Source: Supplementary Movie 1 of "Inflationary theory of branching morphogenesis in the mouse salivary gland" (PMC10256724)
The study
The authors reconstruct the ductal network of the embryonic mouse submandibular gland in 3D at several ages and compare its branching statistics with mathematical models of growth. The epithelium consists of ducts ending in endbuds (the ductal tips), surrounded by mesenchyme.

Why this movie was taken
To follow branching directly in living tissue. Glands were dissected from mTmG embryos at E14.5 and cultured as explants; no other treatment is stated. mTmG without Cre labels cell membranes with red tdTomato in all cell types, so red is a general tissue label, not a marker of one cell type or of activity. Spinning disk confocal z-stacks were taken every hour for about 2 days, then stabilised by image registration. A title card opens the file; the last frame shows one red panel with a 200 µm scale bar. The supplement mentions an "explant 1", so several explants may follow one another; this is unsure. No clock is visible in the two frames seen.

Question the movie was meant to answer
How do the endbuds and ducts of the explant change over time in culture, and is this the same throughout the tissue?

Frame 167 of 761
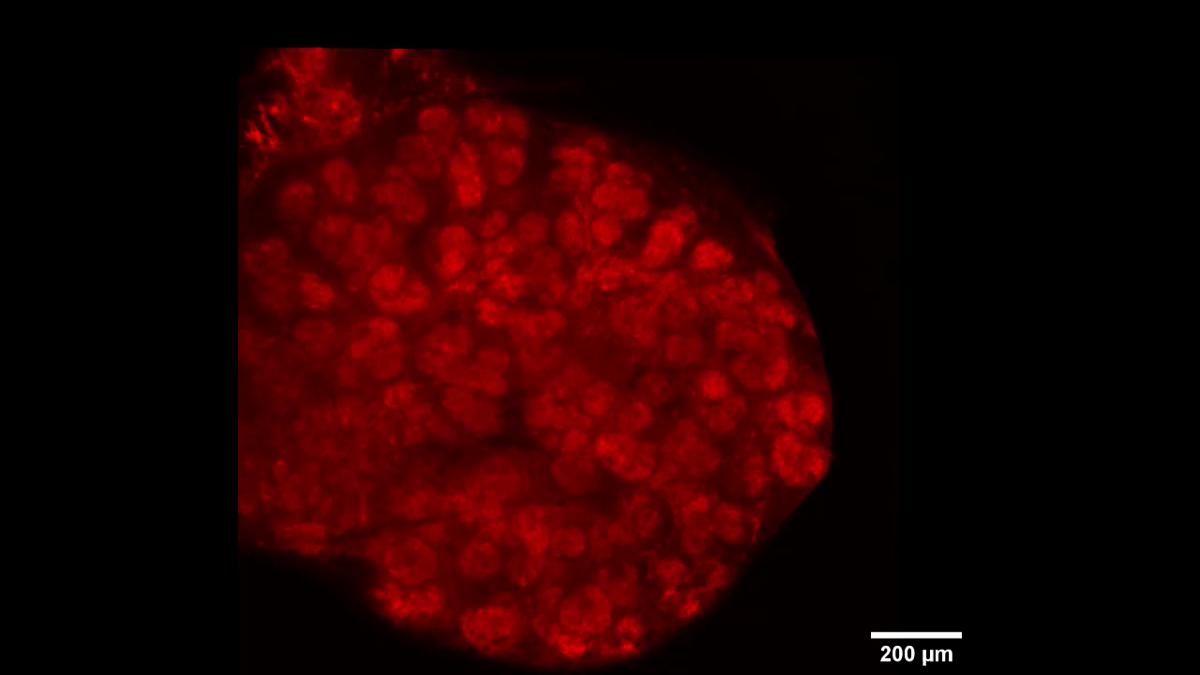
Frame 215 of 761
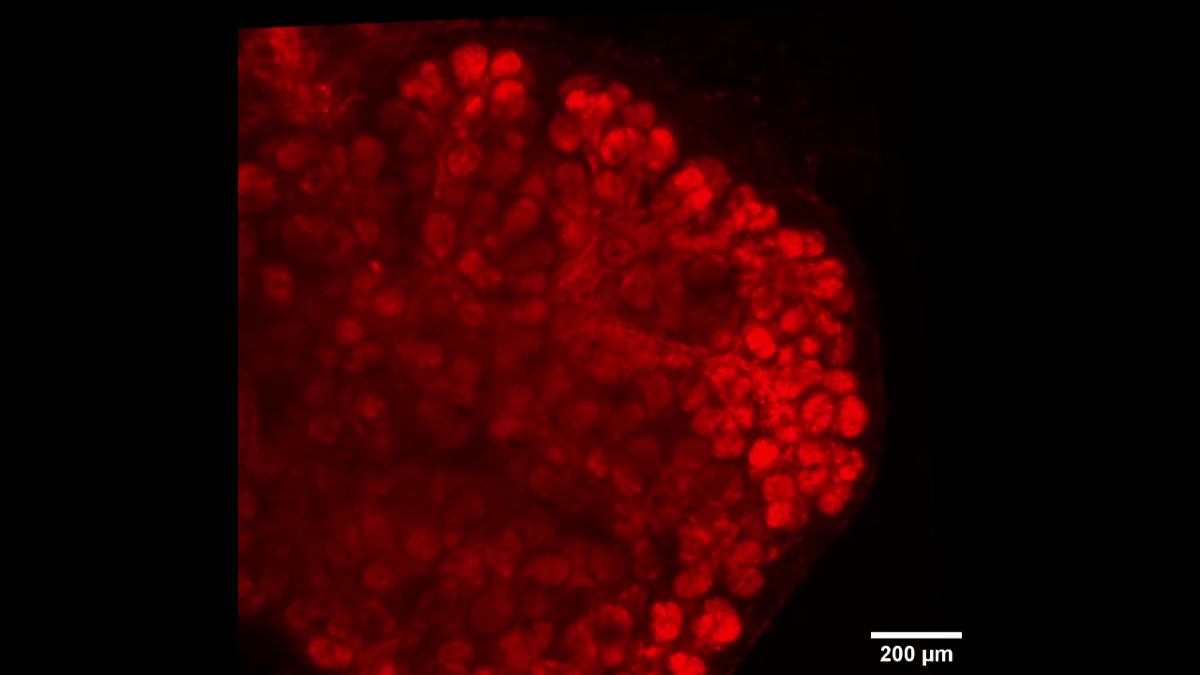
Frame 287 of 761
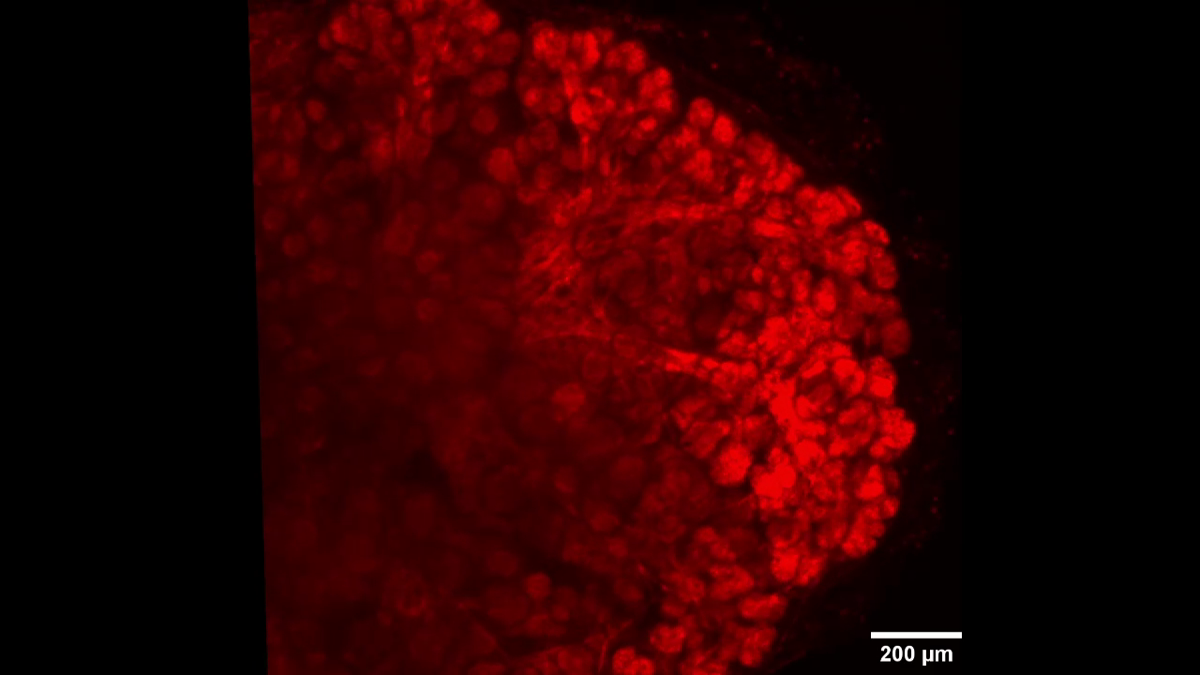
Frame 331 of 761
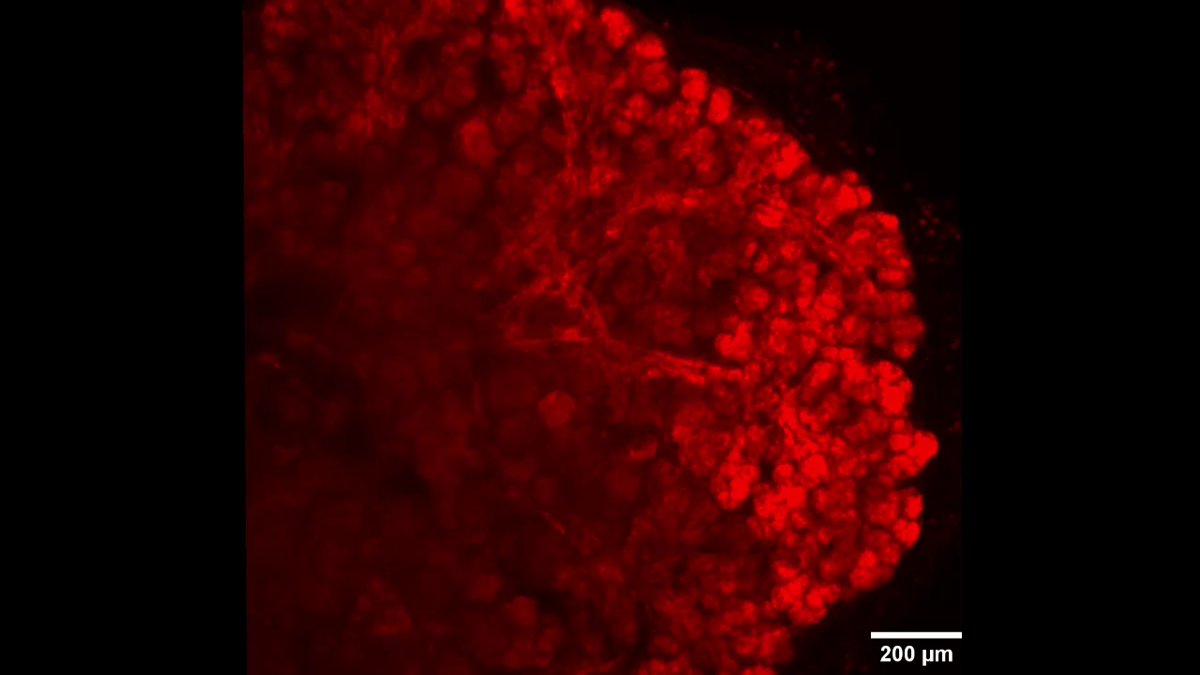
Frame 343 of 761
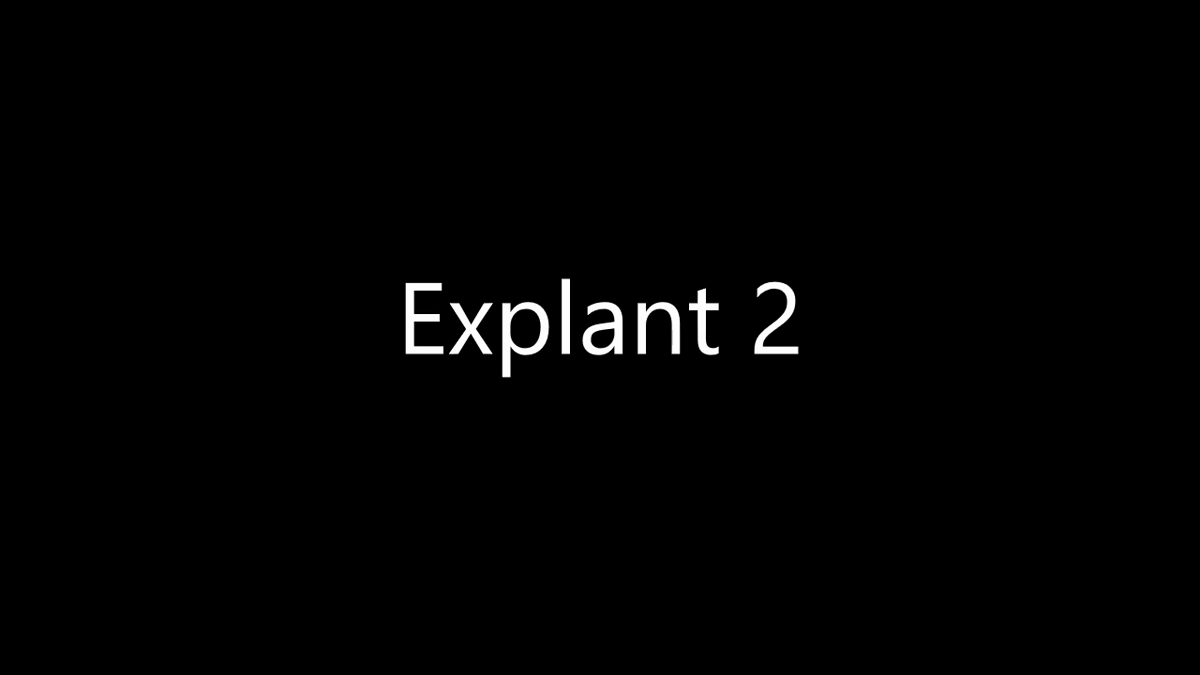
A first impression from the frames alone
Neighbouring buds have different fates: some split repeatedly while adjacent ones stay single. Seen: at 287-331 in explant 1, one outer cluster breaks into lobes while two nearby upper-margin buds move outward but stay rounded. In explant 2 some buds near 70 um resolve into lobes near 50 um. Buds on the inward side of marginal lobules also become knobbly, and one interior profile in explant 3 resolves into two. Position alone therefore does not set the outcome. Inference: splitting may have a random component, or depend on very local signal supply, crowding or stage in the clefting cycle.

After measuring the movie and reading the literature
Neighbouring gland buds split hours apart
In growing mouse salivary glands, some buds side by side at the edge split many hours apart, but of four late edge buds followed two later split, one began to look cleft and one was still single at the end, and the source paper already reports that some buds branch up to four times while others do not branch.

What failed or could not be tested comes first. A test of whether bud size predicts split time found no support in seven rim buds (rho -0.52 to +0.05, all p at least 0.23; outlines poor). Lasting fates cannot be tested in a 38-hour movie, clefts in other planes cannot be checked without the z-stacks, and the reader's interior example was not verified.

What is seen is a difference in timing. In explant 1 an outer margin bud indents at about t16-20 and has several lobes by t30-33, while two upper-margin buds stay rounded. In explant 2 one of two touching margin buds indents at about t12-14 and the other becomes lobed at t32-37. Neighbours differ clearly in 2 of 3 explants. In explant 3 a slow bud grows round until t24-28, then indents.

The wording 'different fates' is stronger than the data. The two rounded buds were not old unsplit buds: they separated from one parent at t14-18. Of four late buds followed, two later lobed or indented, one (explant 1 left) shows a cleft-like band in the last hours, and one (explant 1 right) elongated without a clear cleft. In explant 1, 7 of 7 rim buds chosen as traceable showed splitting or a cleft-like line by t38, scored by eye and unblinded. I therefore read the 'single' margin buds as between splits, about 75% likely for the buds counted.

Why timing differs is untested. Stage since the last split is plausible (about 45% as main cause), but only one family has a known birth time. Size is not supported: besides the correlation, the late explant 2 bud had about the same equivalent diameter as its early neighbour, though it was narrower and outlined with stalk. Chance is as good: the paper models splitting as a Poisson process with one split per 19 hours, under which 20 hours without a split is ordinary.

The source paper already states the observation: some tips branched as many as four times and others not at all, drawn for explant 1 in Supplementary Fig. 1. Its 3-day explant trees are equally uneven, and its model mixes active and delayed tips. Stochastic branching of equivalent tips was proposed earlier for other organs, with a kidney objection on termination. Only the hour-by-hour timing of a few named neighbours is left as new. The decisive test is birth and split times and volumes of many buds in the original stacks.

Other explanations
1) Random (Poisson) splitting of equal buds, the paper's model. About 50% that chance contributes; not separable from staging here. For: no size-onset correlation. Exponential wait of mean 19 h gives about 35% unsplit at 20 h (my arithmetic). Against: nothing decisive.
2) Size threshold. About 20% as main cause. For: long growth before indentation in explant 3. Against: a check and the explant 2 pair, as above. Outlines are too poor to exclude it.
3) Crowding or local signal. The paper supports it for margin versus interior. The rounded explant 1 pair faces open margin, against it there. Neighbour distance was not measured. About 25% as a contributor.
4) Clefts hidden in z or by display. Bright buds in explants 2 and 3 are near ceiling. About 20% that it makes much of the delay apparent.
5) Registration or focus false splits. Under 10% for buds followed continuously; higher for the interior profile.
6) Lasting fate difference at the margin. About 10%: 1 of 4 late buds stayed single to the end, and the movie is too short.

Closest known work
Nearest: PMC10256724 (source, opened): same movie, same statement that tips branch a variable number of times, same stochastic and delayed reading. Left over: hour-by-hour timing of a few named margin neighbours, a detail and not a new phenomenon.
PMC5610190 (opened, passages): mammary, kidney, prostate; equipotent tips branch stochastically, neighbouring subtrees differ widely. Other organs, from reconstructions.
PMC6115188 (opened, passages): kidney; no random termination of branching. About termination, not timing.
PMC5954160 (opened, passages): salivary time-lapse from E13; clefts by differential growth and folding. No neighbour comparison in those passages.
PMC3836695 (search opening only): cleft progression model.

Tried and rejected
My first reading, that late buds are mainly smaller, was tested on seven rim buds and not supported, so it is withdrawn as the main cause. Watershed outlines failed for the lobing explant 1 bud at t14, t18, t22 and t24 and merged neighbours in explant 3 at t2 and t26; those values are not used. In a check A_right, A_left, B_left, B_right and C_low outlines change much with threshold or merge, and the parent of the pair includes neighbouring buds behind it. Interior explant 3 buds were viewed but not scored. No waiting-time fit: too few buds with known birth. Searches on salivary bud timing, bud size and kidney tip timing gave no direct match.

